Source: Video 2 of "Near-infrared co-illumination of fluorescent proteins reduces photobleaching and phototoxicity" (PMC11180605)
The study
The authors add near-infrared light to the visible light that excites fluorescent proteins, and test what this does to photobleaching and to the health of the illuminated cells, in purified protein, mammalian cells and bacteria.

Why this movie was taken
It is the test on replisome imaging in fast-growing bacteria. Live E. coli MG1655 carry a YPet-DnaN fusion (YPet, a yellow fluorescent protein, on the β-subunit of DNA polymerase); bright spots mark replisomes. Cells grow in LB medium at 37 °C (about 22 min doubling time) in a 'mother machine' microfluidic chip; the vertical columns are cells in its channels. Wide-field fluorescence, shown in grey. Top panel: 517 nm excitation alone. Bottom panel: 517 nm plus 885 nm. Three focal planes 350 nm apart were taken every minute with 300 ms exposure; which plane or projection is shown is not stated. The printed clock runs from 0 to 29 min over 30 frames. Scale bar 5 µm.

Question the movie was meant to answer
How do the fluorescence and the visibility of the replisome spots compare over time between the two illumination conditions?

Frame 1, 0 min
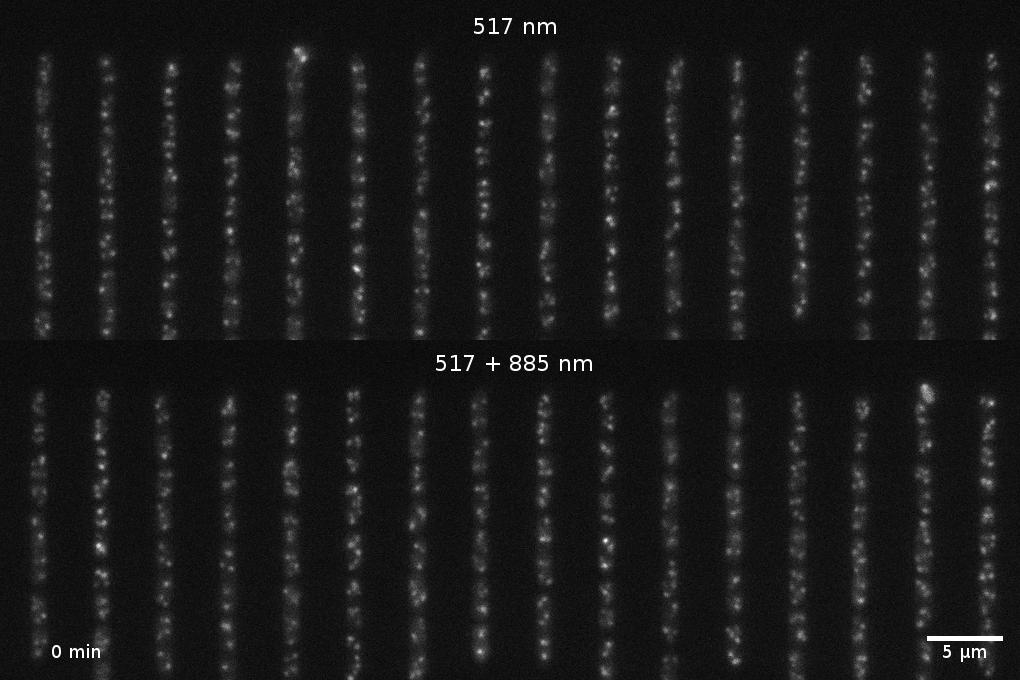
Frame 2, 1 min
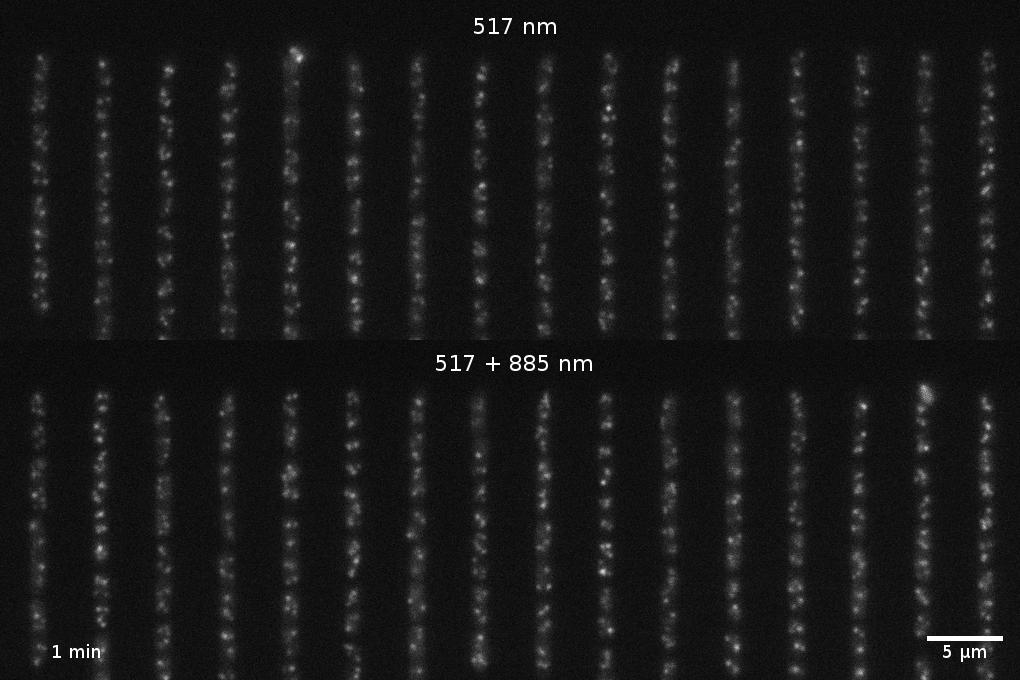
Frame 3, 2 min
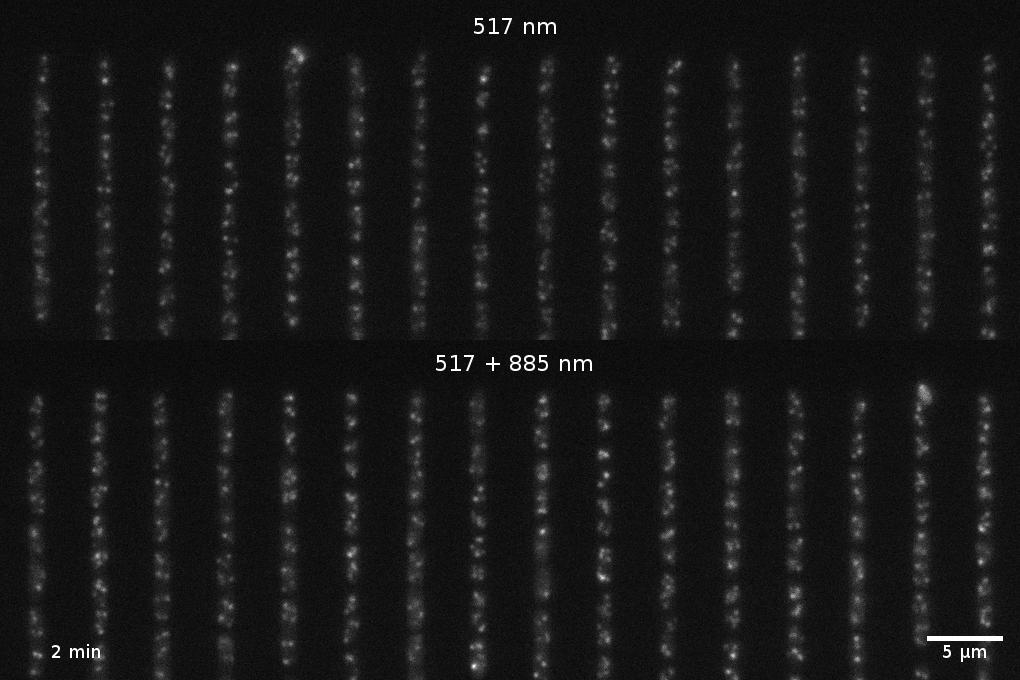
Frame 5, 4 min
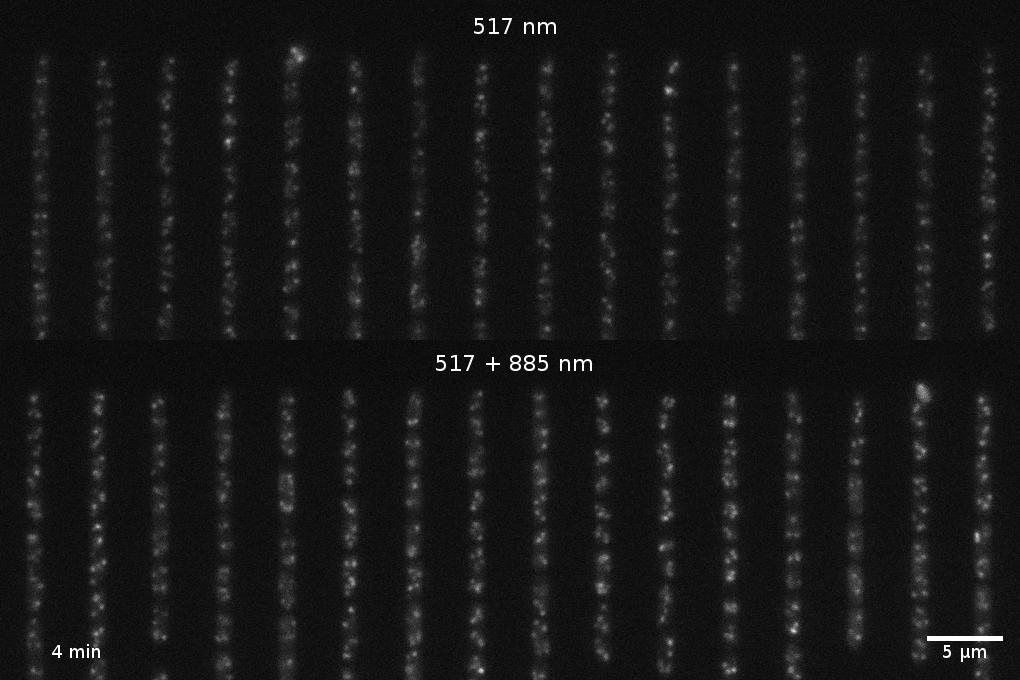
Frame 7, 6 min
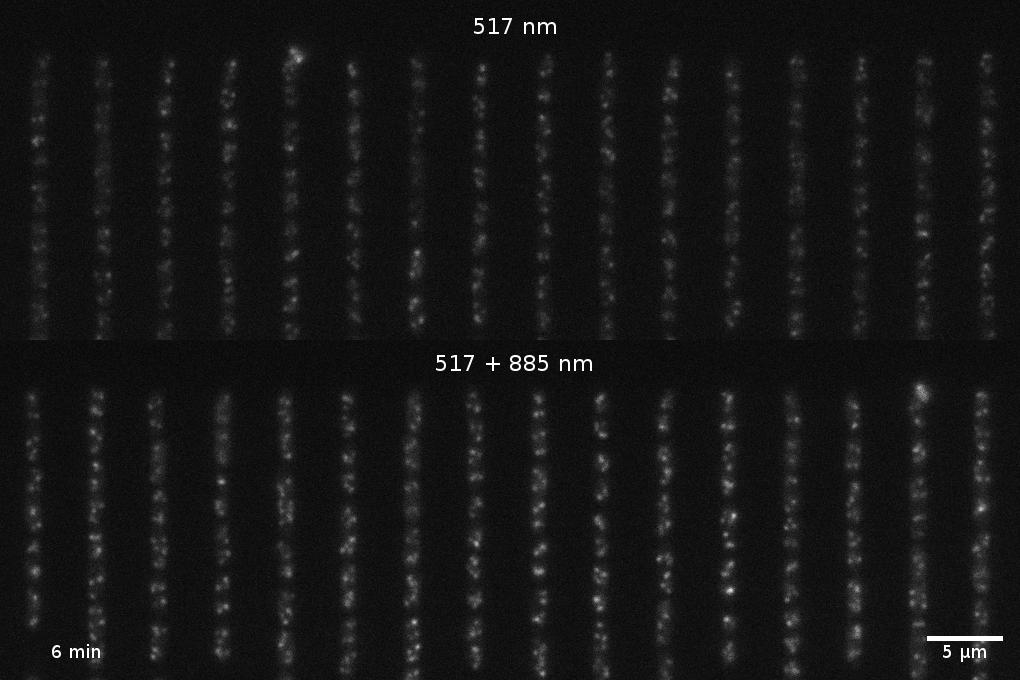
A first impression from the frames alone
Both populations settle faster and higher than growth plus one bleaching rate allows, as if YPet had a second source of recovery. If cells replace YPet only through growth-linked synthesis (about 0.033 per min at the measured doubling time), the approach rate to a plateau should equal the growth rate divided by the plateau fraction. The levels in the notes give about 0.11 per min expected against roughly 0.19-0.21 observed under 517 nm alone (60% at 4 min, 40% at 10 min, plateau 29%). With 885 nm, about 0.05 is expected against roughly 0.10-0.11 observed (90%, 80%, plateau 70%). The mismatch is therefore about twofold in both conditions. A fixed unbleachable fraction or autofluorescence would have to be about 15% in one and nearly 60% in the other, although both populations began equally bright. A return supply about twice the growth rate fits both better. Inference: part of the early loss is reversible, with YPet coming back from a dark state between exposures; a mixed pool of fast- and slow-bleaching YPet, itself shifted by 885 nm, is the main rival. This extends the summary's plateau remark, which covered one condition only.

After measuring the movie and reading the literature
Yellow-tagged bacteria fade, then level off unexpectedly early
In one movie, growing bacteria under 517 nm light alone stop fading sooner and at a higher brightness than growth plus one constant bleaching rate allows; why is untested, and the paper's own control data speak against the yellow tag simply switching itself back on.

The deciding tests, a dark pause with translation blocked and unlabelled cells in the same chip, are not in the material, so the cause is untested. What follows separates the measured mismatch from its explanation.

Bacteria that grow while being photographed dilute bleached YPet-DnaN and make fresh protein. If renewal comes only from growth and each exposure destroys a fixed fraction, plateau level times approach rate must equal the growth rate. The first reader argued that it does not, by about twofold, in both panels.

For 517 nm alone this is right. Spot patterns slide down the channels at 0.033 per min in both panels, without slowing. The 517 signal levels at 0.33 with an apparent supply of 0.064 (95% 0.059-0.069), above growth in 16 of 16 channels of this one field. With 885 nm, only 11 of 16 channels exceed growth, the interval 0.030-0.091 includes it, and spot contrast gives 0.020. "Both conditions" is not established.

The reader's dismissal of autofluorescence was faulty: one shared offset of 20% fits the mean nearly as well, and an offset has the best AIC on spot contrast. Yet diffuse light should hardly enter spot contrast, which levels at the same 0.33 instead of about 0.17. It is weakened, not excluded.

YPet returning from a dark state fits the mean signal best by a small margin, but not the spot contrast. Supplementary Fig. 13b gives an indirect test: YPet cells that barely grow receive 2-s pulses every 4 min. Recovery at the needed rate should bend that curve early. Decay stays near 0.019 per min for 72 min; growth alone fits (rms 0.0077), the reversible model does not (0.070), and a synthetic recovery curve would have been detected. The caveats are free YPet, another medium, phototoxic damage, eye-digitised points, and a slower last window.

If supply equals growth, bleaching per exposure must fall about twofold. I favour non-constant bleaching of YPet-DnaN, at about 45%. Bleaching per nominal second of light is about three times faster here than on the pad, so the preparations differ. Against this, the published pad decay put through growth renewal misses the 517 curve and asks for 0.054, and models with extra supply have better AIC on the mean signal. Extra renewal of the fusion stays open.

The paper plots these curves (Supplementary Fig. 9c) without analysing the plateau; fast-then-slow decay from photoswitching is known. What is new is a quantitative departure from the simplest model under 517 nm, with modest interest and no support for the proposed mechanism.

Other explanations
1. Reversible YPet dark state (the reader's inference), about 12%. For: best AIC on the mean signal (-609); a small reversible component over about 1000 s is shown for purified EGFP (Supplementary Fig. SD9, text). Against: in Supplementary Fig. 13b (mean of 14 colonies, digitised by eye) the decay does not slow early (-0.020, -0.018, -0.020 per min in successive 24-min windows); the movie's reversible parameters give rms 0.070 against 0.0077 for growth alone; a synthetic recovery curve was detected by the same test. On spot contrast the reversible fit runs to an unphysical bound and its recovery rate (0.0085, s.e. 0.06) is not different from zero. Limits: free YPet, other medium, phototoxic damage; the last window of Fig. 13b does slow (-0.010).
2. Extra renewal of the fusion, about 13%. For: one supply of 0.064 fits the mean signal of both panels. Against: needs a degradation half-life near 23 min; most E. coli proteins are stable under carbon limitation (PMC11246515; no DnaN value found); on spot contrast it fits less well than an offset or two pools. Fig. 13b (fitted extra supply 0.0002) does not test the fusion.
3. Cell autofluorescence or residual background, about 18%. For: one shared offset of 0.20 fits the mean (rms 0.0072), against the reader's claim that 15% and 60% would be needed; an offset of 0.16 has the best AIC on spot contrast (-446). Against: diffuse light should barely enter band-passed spot contrast, so uniform autofluorescence predicts about 0.17 there, while 0.33 (0.31-0.36) is seen. No unlabelled cells in the chip were available to settle it.
4. Instrument drift, about 12%. Unequal light along channels is not supported; a slow lamp change is not excluded. A near-stationary blob in the 517 panel falls steadily to 0.34 without a plateau, and the 885 blob to 0.80; one blob per panel, identity unknown.

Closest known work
Nearest opened: PMC11180605 (source): plots these intensity curves and biphasic YPet bleaching, and describes a small reversible component for EGFP. Left as new: only the quantitative mismatch between plateau and measured growth under 517 nm alone.
PMC4169462 (opened, passages): GFP photoswitching gives a fast then slow time-lapse decay, citing the same proposal for CFP and YFP. Differs: live mammalian-type FRAP context, no growth term.
PMC4284645 (opened, passages): YPet-DnaN in E. coli microfluidics; corrects for bleaching, negligible immature YPet; slow growth (84 min), no plateau analysis in the passages.
PMC11246515 (opened, passages): most proteins stable in carbon-limited E. coli.
PMC5957405 and PMC3528736 (search results only): Tsr-Venus recovery by new synthesis; vitamins in medium speed EGFP bleaching.

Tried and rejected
Display nonlinearity (near linear). Change in growth (0.033 per min throughout). Maturation delay (leaves steady-state supply equal to growth; inference). Uneven light along channels. Uniform autofluorescence (weakened, not excluded: spot contrast level against it, spot AIC for it). Published YPet decay with growth-only renewal (misses 517). Reversible YPet on Fig. 13b. Fig. 13b with 885 nm is uninformative: growth-only fits it poorly (rms 0.028) because its decline starts slowly, and a free extra supply comes out at zero. Blobs: identity unknown, not used as proof.

